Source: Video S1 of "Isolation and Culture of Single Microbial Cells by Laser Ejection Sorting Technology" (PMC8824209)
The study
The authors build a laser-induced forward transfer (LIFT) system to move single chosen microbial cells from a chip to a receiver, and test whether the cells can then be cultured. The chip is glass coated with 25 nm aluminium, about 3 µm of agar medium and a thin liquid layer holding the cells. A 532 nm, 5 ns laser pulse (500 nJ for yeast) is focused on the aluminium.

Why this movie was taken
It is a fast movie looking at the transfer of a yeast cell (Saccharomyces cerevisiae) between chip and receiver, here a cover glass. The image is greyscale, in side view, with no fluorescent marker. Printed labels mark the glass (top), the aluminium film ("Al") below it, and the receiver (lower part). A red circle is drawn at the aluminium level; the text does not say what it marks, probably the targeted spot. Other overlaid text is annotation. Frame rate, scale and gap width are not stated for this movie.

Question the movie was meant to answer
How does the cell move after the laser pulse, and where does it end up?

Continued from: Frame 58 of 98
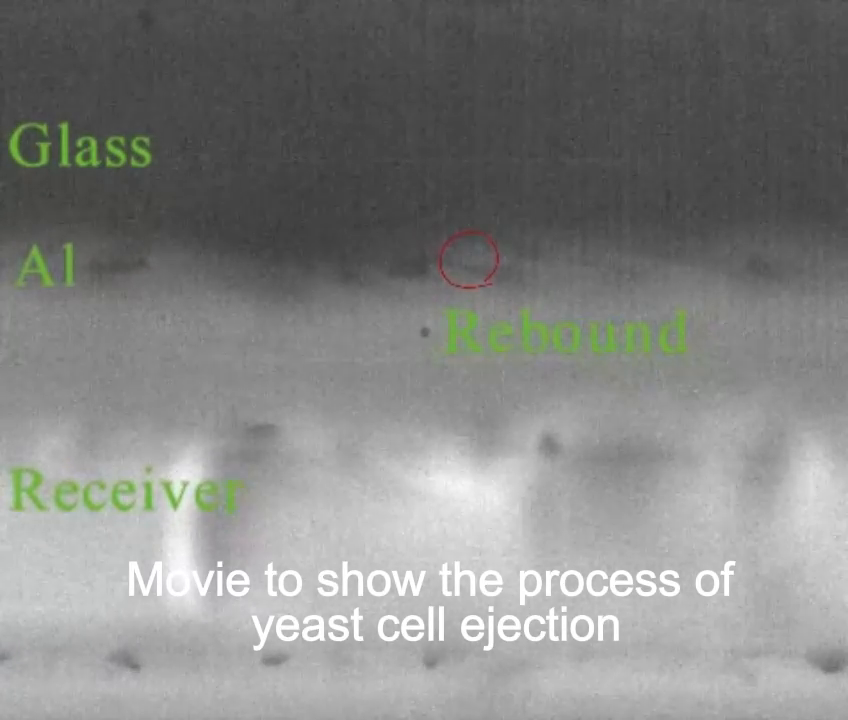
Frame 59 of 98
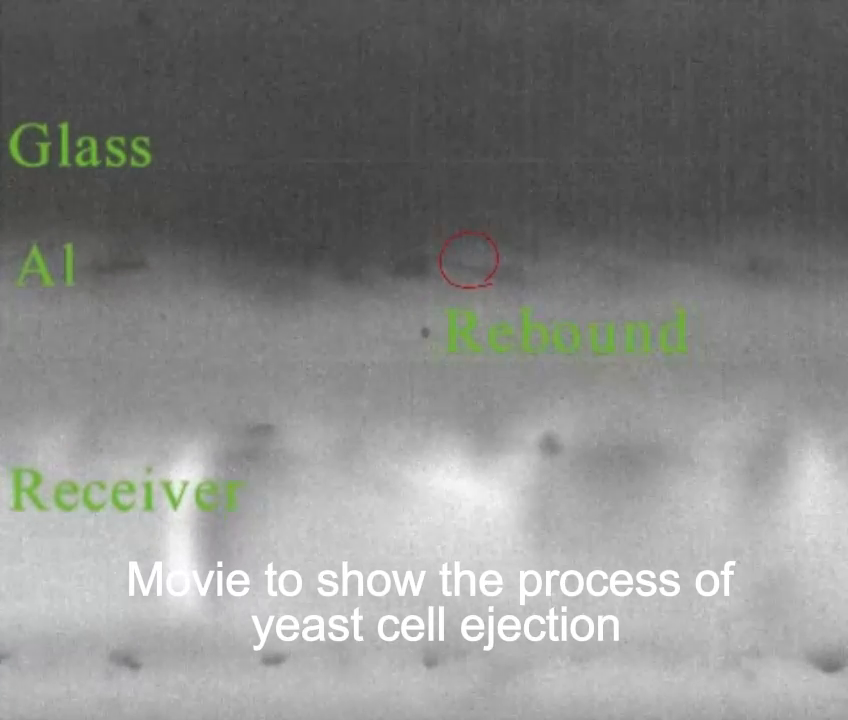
The ejected yeast cell, or its droplet, is still settling too slowly for a single step to show, and it makes no further climb or sideways jump. The body beside "Rebound" keeps its size, so there is no sign of drying.

The older body at the receiver looks rounder and smoother, but it has not moved, and the shading around it and the film under the aluminium change texture at the same moment. This is therefore probably another video-coding refresh rather than that body swelling, wetting the glass or being struck by a new arrival. Nothing more leaves the film at the circled site, and the launched cell has not landed.

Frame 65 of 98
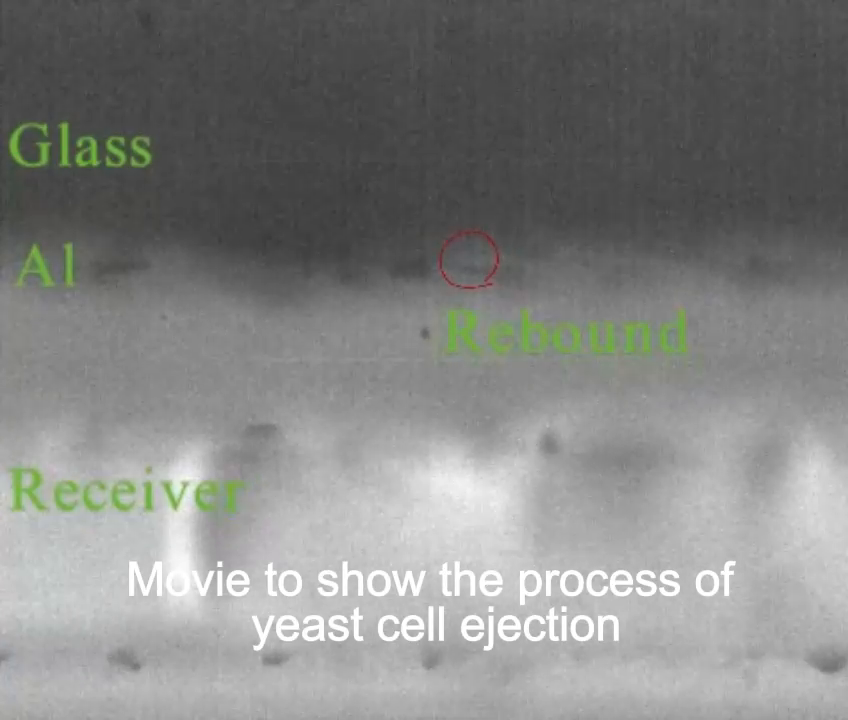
The ejected yeast cell, or its droplet, keeps settling and is now about half its own width below the top of its bounce. The drop within these six steps is less than a tenth of its width, so it shows only as part of the longer trend. The body beside "Rebound" keeps roughly its size and its line of fall, so drying cannot be read from it and no sideways flow is apparent.

The older body at the receiver looks slightly less round by the end, but it stays put and the soft shading around it varies at the same time, so this is probably flicker rather than a cell deforming, drying or being struck. The film at the circled site shows no new bulge or jet, so nothing suggests a second ejection. The launched cell's final resting place is still unseen.

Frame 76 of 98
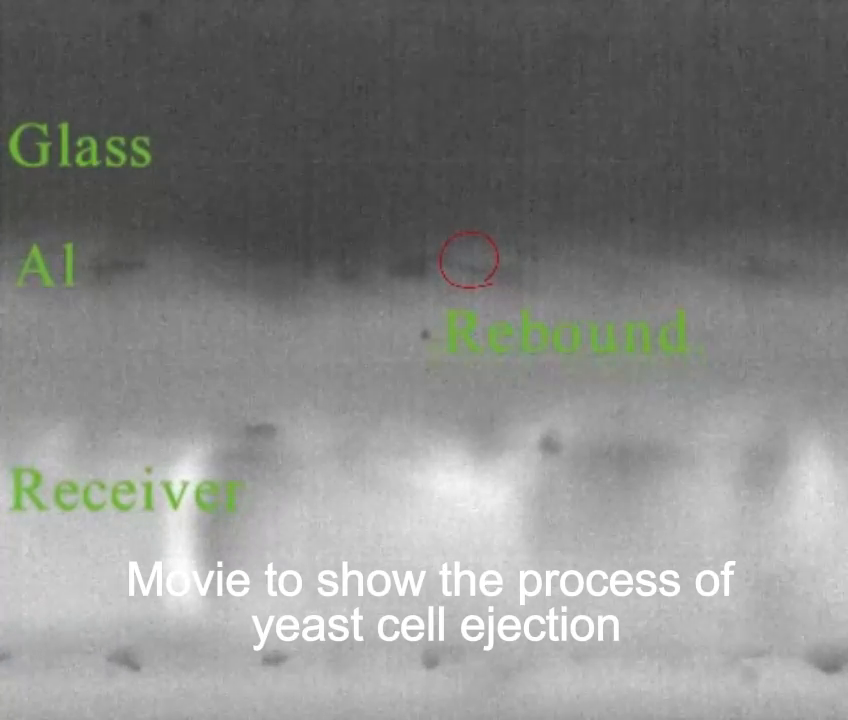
The ejected yeast cell, or its droplet, has sunk further and is now about seven-tenths of its own width below the top of its bounce. Over these eleven steps it falls by roughly a sixth of its width, enough to see when the first and last frames are compared with the fixed film and receiver, and with no sideways drift that stands out. This is the descent that should follow a bounce stopped by drag. The body beside "Rebound" looks a little smaller and fainter than at frame 65, but the dark patches along the film soften too, so this is not good evidence that liquid is evaporating or that the cell is shrinking.

The film at the circled site shows no new bulge or jet, and the older body at the receiver stays in place with only flicker in its outline. Neither a second ejection nor a landing is visible, so where the launched cell ends up remains unknown.

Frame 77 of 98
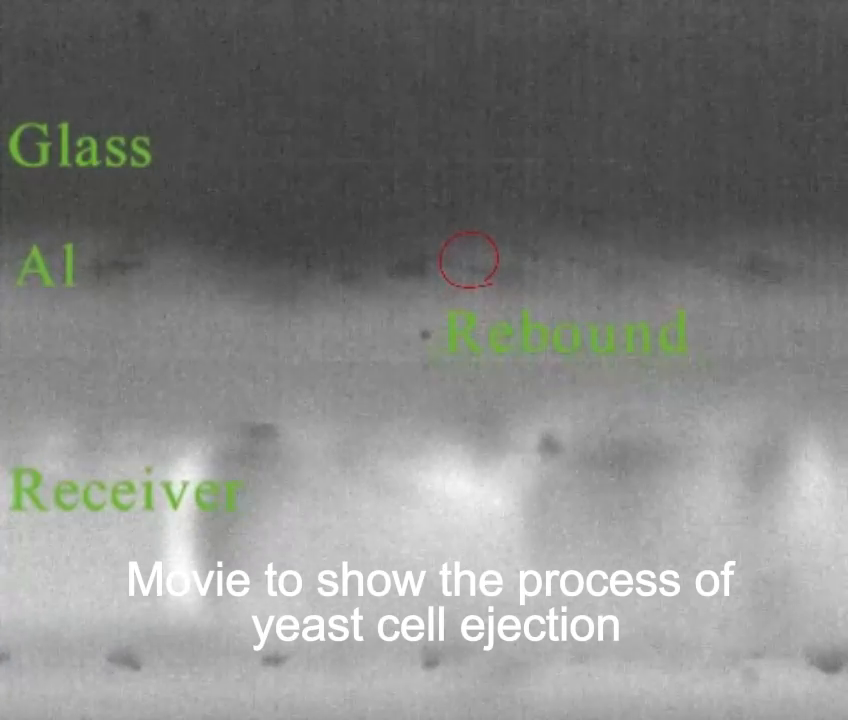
The ejected yeast cell, or its droplet, does not resolvably move over this single step, which its slow settling predicts; it is still short of halfway down to the receiver. It gets no smaller or fainter than at frame 76, so the slight dimming noted there gains no support as drying or shrinkage.

The older body at the receiver looks rougher and less round, but it stays in place while the dark patches along the film and the shading over the receiver change texture together. This again points to a video refresh rather than that body deforming or being struck. The film at the circled site releases nothing more, and the cell's landing remains unseen.

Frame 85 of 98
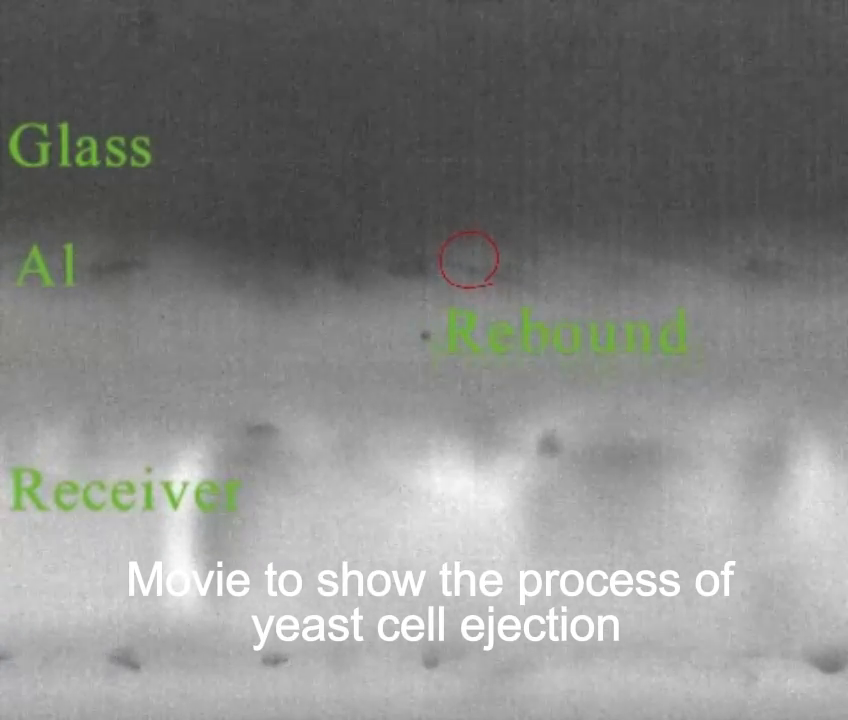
The ejected yeast cell, or its droplet, goes on sinking at the same gentle rate, dropping about a tenth to a seventh of its width over these eight steps. It is now more than three-quarters of its width below the top of its bounce. The even pace after so many frames is what a body at its settling speed should show. The body looks slightly smaller at the end, but the dark patches along the film soften too, so this is weak evidence for drying.

The diffuse dark shading beside the older body at the receiver becomes more distinct and then varies, without spreading or travelling. It is therefore unlikely to be liquid wetting the glass or a new arrival. That body stays in place and nothing more leaves the film at the circled site, so the launched cell has still not been seen to land.

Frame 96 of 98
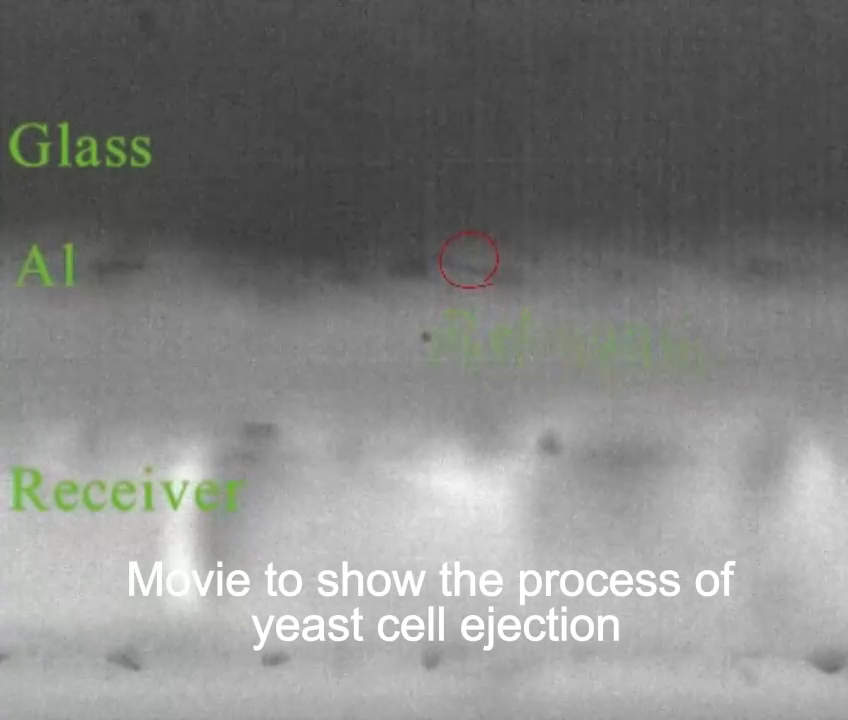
The ejected yeast cell, or its droplet, is still settling as the "Rebound" label fades, and it is now almost one full body width below the top of its bounce. The small dark body remains beside the dissolving letters, so it is not part of the text. It looks as large and dark as before or slightly crisper, so the hints of shrinkage I noted at frames 76 and 85 were probably flicker rather than drying.

The fall has stayed slow and nearly straight while the label was shown, so it reflects the cell's own settling rather than a picture held for the annotation. Nothing more leaves the film at the circled site, and the older body at the receiver stays put.

With almost no footage left, the landing remains unseen. If the bounce reading is right, bare cover glass did not hold the cell at first contact; a wet or soft receiver would probably capture it better by absorbing the impact and holding it by capillary forces.

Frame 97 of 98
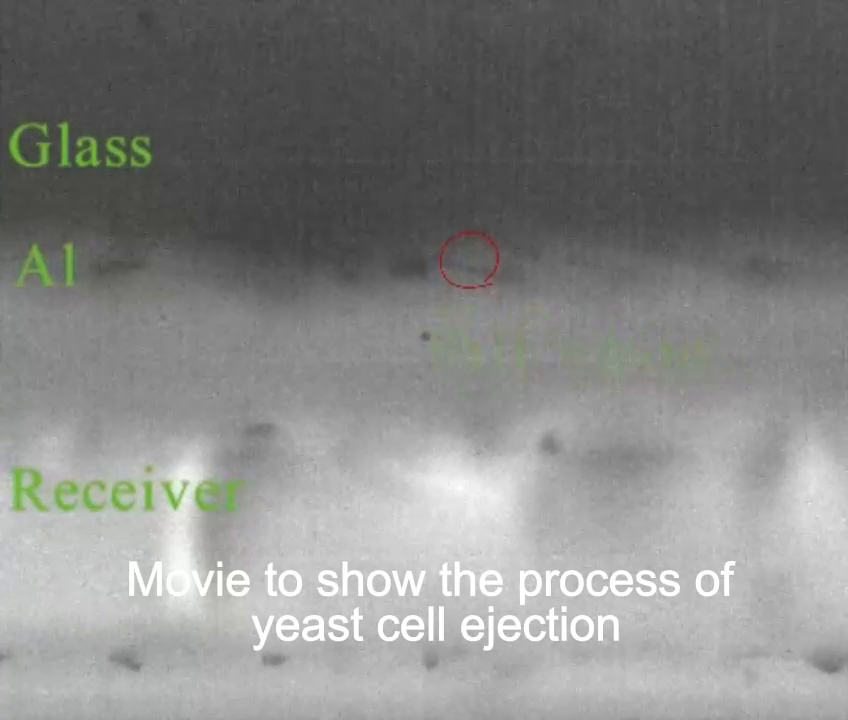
The ejected yeast cell, or its droplet, remains airborne and moves too little over this single step to measure, as its slow settling predicts. The lettering beside it has faded almost completely and is too faint to read with confidence, while the body remains just as distinct.

The film at the circled site releases nothing more. The older body at the receiver and the diffuse shading beside it soften only slightly and stay in place, so there is no sign of a landing or of liquid spreading on the glass.

The footage therefore supports a cell leaving the chip, probably rebounding from the receiver and then sinking again under gravity. Its final resting place remains unseen, and nothing here tells us whether it survived; that needs the culture tests.

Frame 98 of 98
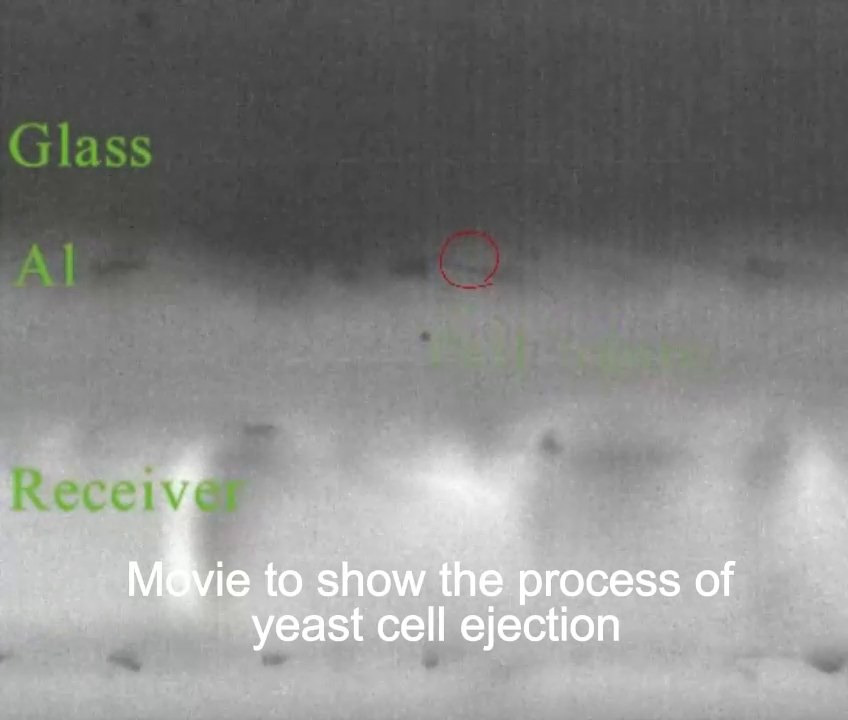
The ejected yeast cell, or its droplet, is in the early part of its second descent. It does not resolvably move in this last step, but it is almost one body width below the top of its bounce. The small dark body keeps its size while new lettering forms beside it. The faint letters now look like "Fall again", so my frame 97 reading of text simply fading out was probably incomplete. If that is right, the authors are naming the slow fall already under way.

This descent is driven by gravity and limited by air drag, probably to about 1 mm/s for a cell this size. At that speed the cell would carry so little energy that surface adhesion could hold it where the first impact probably did not. No landing is visible here, and most of the gap below the cell is still to be crossed, so its final resting place and its survival remain unknown.

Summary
Yeast cells rest in a liquid film over agar and aluminium. They cannot launch or steer themselves: a laser pulse absorbed by the metal probably makes a gas pocket that throws the chosen cell off, as vapour bubbles do in a related yeast-printing system (PMC9456252). Drag, gravity and adhesion then decide its path. No clock is shown, so times are frame numbers. Nothing left the chip through frame 7. At frame 8 the small dark spot at the circled site disappeared for good, so the cell was probably launched then; the whole scene also brightened through frame 10. At frame 10 a faint streak appeared above the receiver and then climbed as a compact body, each step about 0.35 to 0.4 of the one before. It stopped by about frame 16, roughly two-thirds of the way back to the chip, beside the label "Rebound". From there to frame 98 it sank slowly and steadily by almost its own width, while the older body at the receiver stayed fixed.

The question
Partly answered. The cell, or its droplet, appears to leave the circled site, cross the gap within two distinct image intervals, bounce off the receiver, climb back without reaching the chip, and begin a slow second fall. The departure shows as the lost spot between frames 7 and 8, the rise in frames 10 to 16, and the fall from about frame 24 on, with lettering resembling "Fall again" at the end. The outward flight and the impact are not seen. The bounce is inferred from the rising path, which traces back to the receiver near the target, and from the authors' label; a second cell knocked up from the receiver is not excluded. The movie ends with most of the second fall still to come, so where the cell ends up is not shown. Nor can it show survival.

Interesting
First, cover glass apparently did not capture the cell at first contact. The stiff wall and scant liquid may have returned energy, or rising air may have lifted it. Moderate confidence; compare dry, wet and agar-coated receivers, and beads with wall-digested cells.

Second, the stop and the fall together act as a ruler. Drag removes the climb in about one frame, and the body then sinks about 1.5% of its width per distinct image. For a water-like sphere in still air, these two numbers need no scale bar: they give a body about 5 µm wide, roughly 10,000 to 13,000 frames per second, a fall near 0.9 mm/s and a climb of about 0.3 m/s just after the streak. Haploid yeast are about 4 to 5 µm (PMC9883461), so the flyer is probably one cell with little liquid. Moderate confidence in the size, lower in the rest, since blur affects the apparent width; calibrate scale and frame rate, and use beads of known size.

Third, the nearest dark patch, about six body widths from the lost spot, keeps its place and contrast, while the climb leans about 12 degrees from vertical. The push may be local enough to spare neighbours, while the bounce deflects the cell. Low confidence, since the patches may not be cells; label the cells and map neighbours and landing positions over many shots.

